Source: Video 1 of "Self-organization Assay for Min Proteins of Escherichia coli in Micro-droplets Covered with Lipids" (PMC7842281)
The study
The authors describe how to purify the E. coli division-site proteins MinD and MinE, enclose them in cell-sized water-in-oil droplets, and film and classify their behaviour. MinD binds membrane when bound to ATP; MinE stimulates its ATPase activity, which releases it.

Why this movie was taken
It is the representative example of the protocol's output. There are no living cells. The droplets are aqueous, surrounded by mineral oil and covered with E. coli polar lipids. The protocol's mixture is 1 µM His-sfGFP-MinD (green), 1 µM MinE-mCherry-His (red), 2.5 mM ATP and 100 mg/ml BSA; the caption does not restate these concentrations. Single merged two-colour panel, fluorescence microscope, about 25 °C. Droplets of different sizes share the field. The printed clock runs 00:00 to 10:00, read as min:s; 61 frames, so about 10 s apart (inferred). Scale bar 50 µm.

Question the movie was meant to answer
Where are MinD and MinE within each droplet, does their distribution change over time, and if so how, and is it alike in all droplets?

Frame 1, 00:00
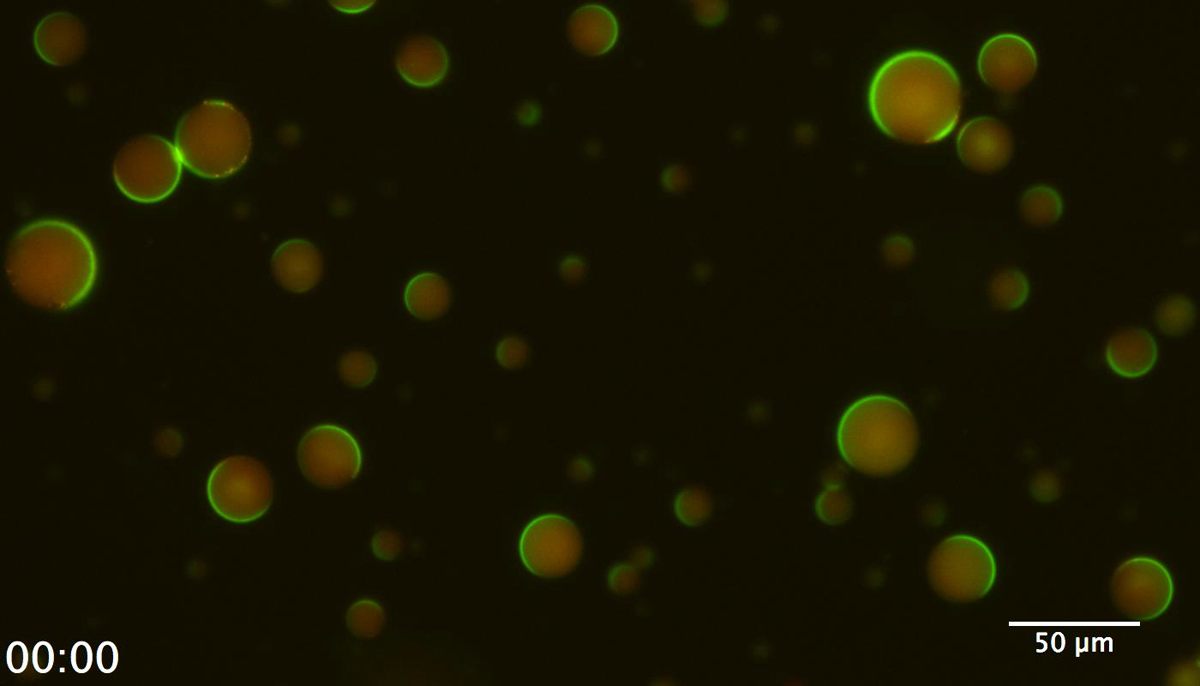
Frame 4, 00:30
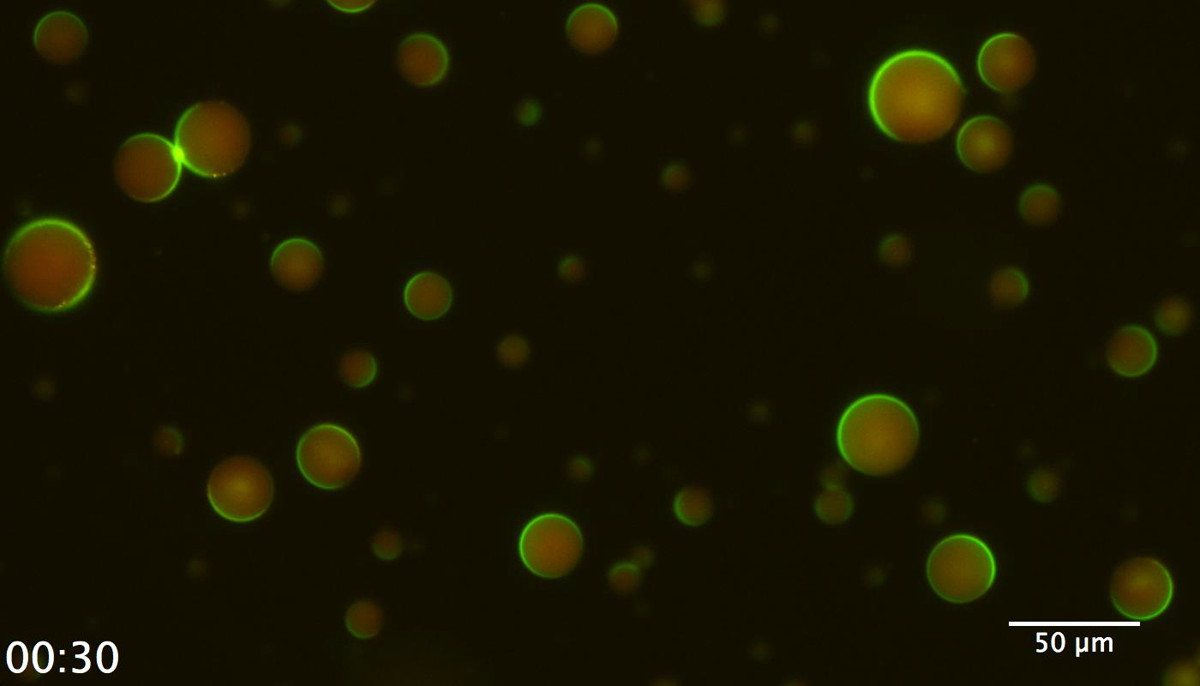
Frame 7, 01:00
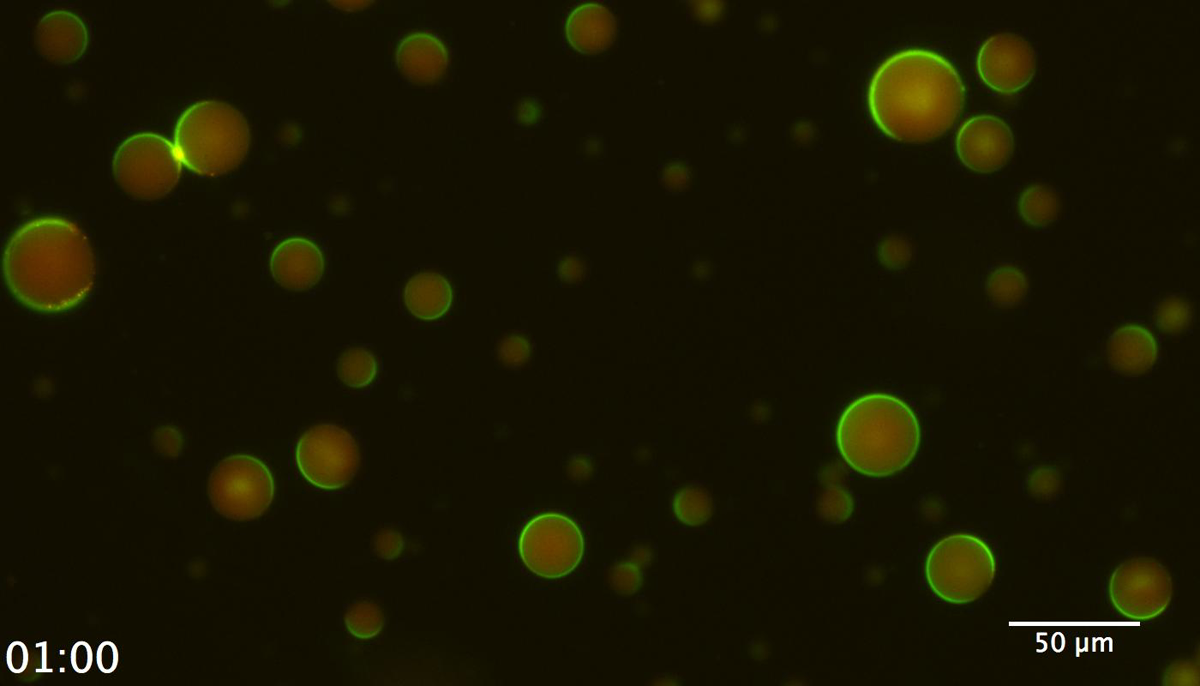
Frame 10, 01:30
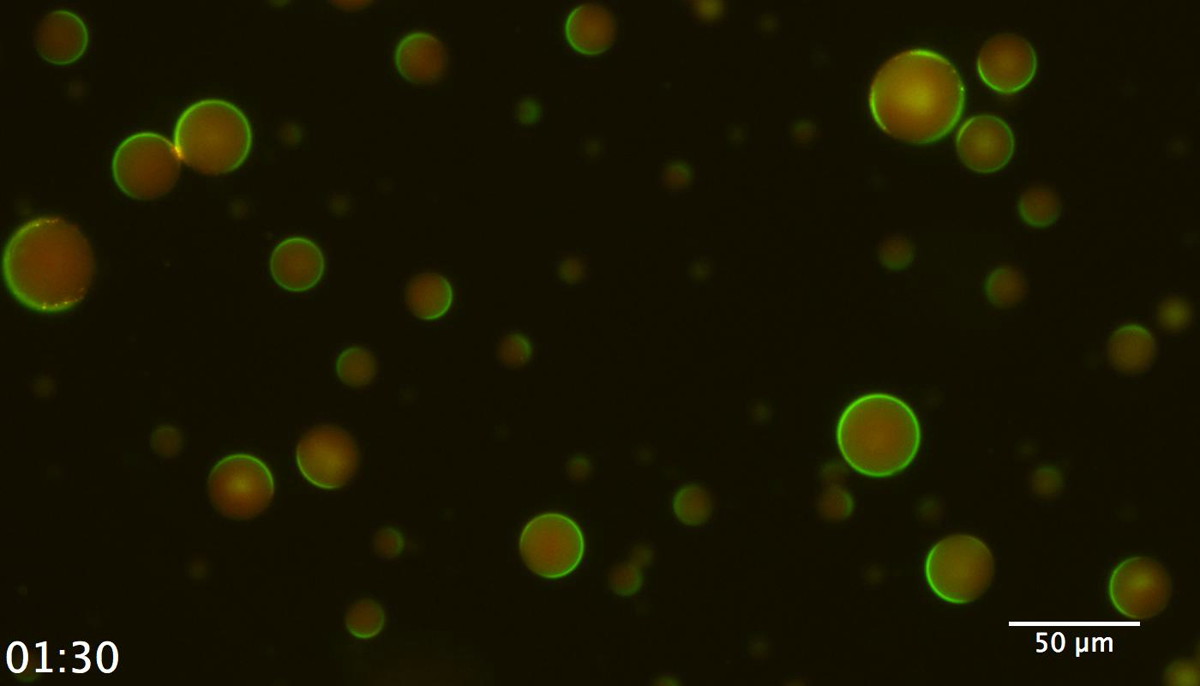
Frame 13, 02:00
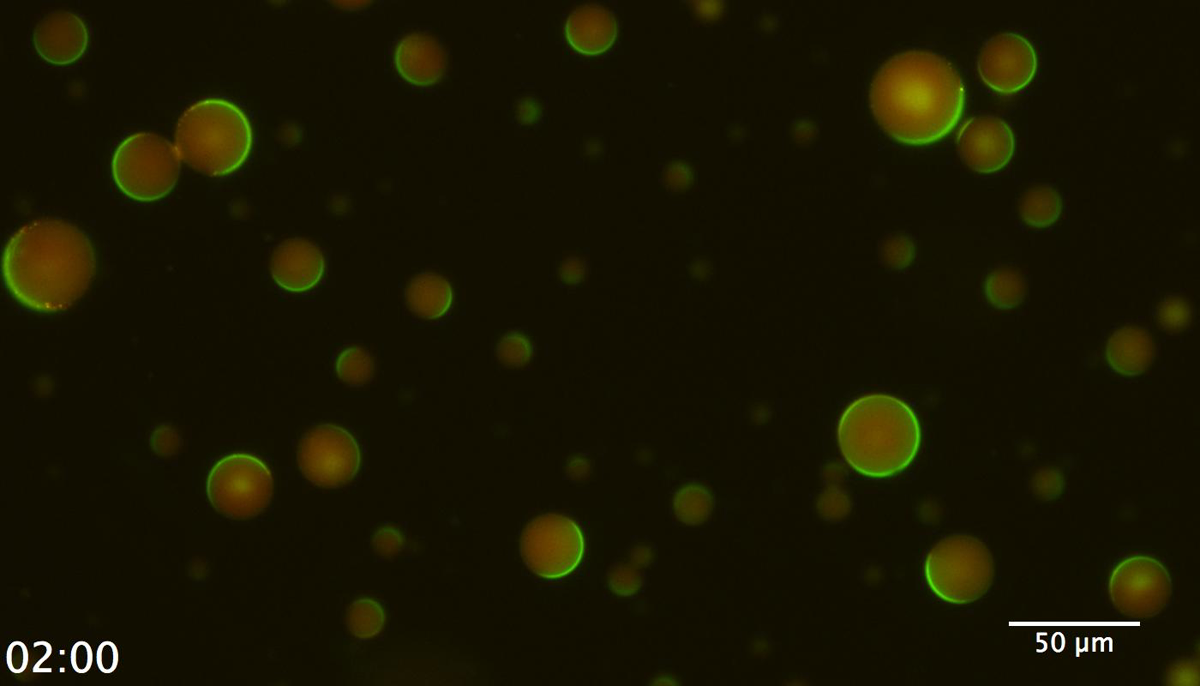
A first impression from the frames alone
The MinD arcs in the touching pair counter-rotate and reach the shared contact together in every cycle. Seen: in the smaller droplet the sfGFP-MinD arc goes from right flank to top, left, bottom and back to the right. In the larger one it goes from the contact over the top to the right, bottom and back to the contact. The senses are opposite, so both patterns move the same way past the contact, like meshed gears. Both brighten beside the contact at about 00:30-01:00, 03:20-04:00, 06:50-07:20 and 10:00, and both periods are roughly 3.2-3.5 min, while periods elsewhere range from about 2.8 to 4.3 min. The notes report no common phase between neighbours and follow the smaller droplet little. Established: MinD and MinE should not cross lipid monolayers and oil. Inference: the contact may couple the droplets, for example if the monolayers zip into a bilayer that changes MinD or MinE affinity, if small solutes cross, or if the contact sets the start of each cycle separately in each droplet. With one pair and about three cycles, two similar periods could coincide by chance. Overlapping rim light inflates the contact signal, but the arc positions away from the contact show the same relation.

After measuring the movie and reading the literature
Two touching droplets show mirror-image protein waves
In the only clearly touching pair of artificial cells (1 of 1), MinD waves circulate in opposite directions like meshed gears and stay in step for about three cycles; none of 275 other droplet pairs matches as well, but whether the contact causes it is untested.

The causal tests cannot be run here: there is one in-focus touching pair, about three cycles and no second movie. What follows concerns that pair only.

Droplets of about 25 and 28 um touch at upper left through a short, apparently flat plate. In the smaller the MinD arc runs counter-clockwise; in the larger it runs clockwise, after a partly standing first cycle. The contact brightens at 40-60, 220-250 and 410-440 s and is rising again at 600 s. The first reader's description is right, apart from the larger droplet's change of mode.

With the contact masked, the rims match as mirror images with correlation 0.87, unchanged when 120 deg on either side is removed, so light spill is not the cause. None of 275 other pairs reaches it, nor do 1,100 random-axis trials except one or two. Allowing eight kinds of relation, still none of 275 does. Whole-rim lag is zero in 7/7 windows, and in 0/275 others. Whole-rim phase drifts 6 deg in 400 s against a median of 59 deg.

Several measurements count against coupling. Four non-touching pairs drift just as little. Non-touching T2 and T3 are nearly in phase at their facing sides, and a flank-only drift measure is matched by 14% of distant pairs. Lags beside the contact shift from 31 to 3 s on one side and 1 to 22 s on the other. The wave in the smaller droplet crosses the contact at ordinary speed. The match grows with time, but so it does in 21 of 34 other well-matched trials. Two faint close pairs are uncorrelated. Nearest neighbours may have slightly similar periods (p = 0.03). Mode change is known in isolated droplets.

Proteins should not cross oil and lipid (established); small solutes or mechanics might link droplets (untested). Contact coupling is known for chemical oscillators in lipid-covered droplets, though not with every recipe. I put coincidence at about 60% and coupling near 30%.

The source treats droplets singly; text, Figures 2 and 4, video still and supplement do not compare neighbours. Searches found no such Min result. The decisive test is many touching pairs filmed for hours, since waves last at least 10 h, and pairs pulled apart.

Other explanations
1. Real coupling through the contact, about 30%. For: best match in the field, 0/275 others; zero whole-rim lag in 7/7 windows, 0/275 others; straight contact plate. Against: no pause or jump at the contact; flank lags not constant; rising match is common elsewhere; faint pairs uncorrelated 0 of 2; no replicate. Link (solute, lipid, mechanical, electrical) untested.

2. Shared composition or local environment, about 8%. For: nearest neighbours have closer periods (median difference 12 s against 21 s permuted, p = 0.03, S excluded). Against: no distance trend (Mantel p = 0.67). Would explain similar periods, not sense or phase.

3. Light spill between rims, about 2%. It inflates the contact, but the relation survives removal of 120 deg on either side.

4. Contact starting each cycle separately: not favoured; ordinary passage speed for S. Local pinning in L near granules at about -75 deg remains possible.

5. Field-wide synchrony: rejected; far-pair facing phases are even (43, 42, 44, 48, 47, 49 per 30 deg).

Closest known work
Nearest in system: PMC6667215 (opened, keyword passages). Same group, same droplets; travelling and pole-to-pole waves, settling from pulsing to standing to travelling in single droplets. No passage found on droplet pairs. What is left as new: a measured mirror match between two touching droplets, one case.

PMC9177070 (opened, keyword passages): standing-to-travelling transitions in Min droplets, which covers L's mode change; no pair coupling found.

Nearest in idea: PMC6107623 (opened, keyword passages). Belousov-Zhabotinsky droplets with lipid in oil; reviews excitatory and inhibitory coupling across contacts, and saw none with one recipe in over 150 arrays. Same geometry, but small diffusing chemicals, not proteins.

PMC7986748 (opened, keyword passages): MinDE with membrane adhesion in flat vesicles; not coupling of compartments.

PMC7610947 (search abstract only): MscL communication in droplet bilayers; not an oscillator.

The allowed searches found no phase-locked Min waves in touching droplets; paywalled papers and full texts were not searched.

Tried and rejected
Light spill as whole cause. Duplicate frames. Global synchrony. Reset or delay at the contact. Distance dependence of periods. Growing match as a sign of entrainment: dropped, because 21 of 34 well-matched random trials also rise. The thirds are 0.80, 0.90, 0.93 normalised within thirds and 0.73, 0.91, 0.96 normalised over the movie. First ridge fit gave a false 6-px gap, corrected with outer edges. Half-movie period fits gave a false 329 s for L. MinE red at the contact exceeds the other rim values at green minima (96, 126, 176 against up to 105, 118, 104; the first does not exceed L's maximum); overlap and granules could explain it, so no enrichment is claimed.

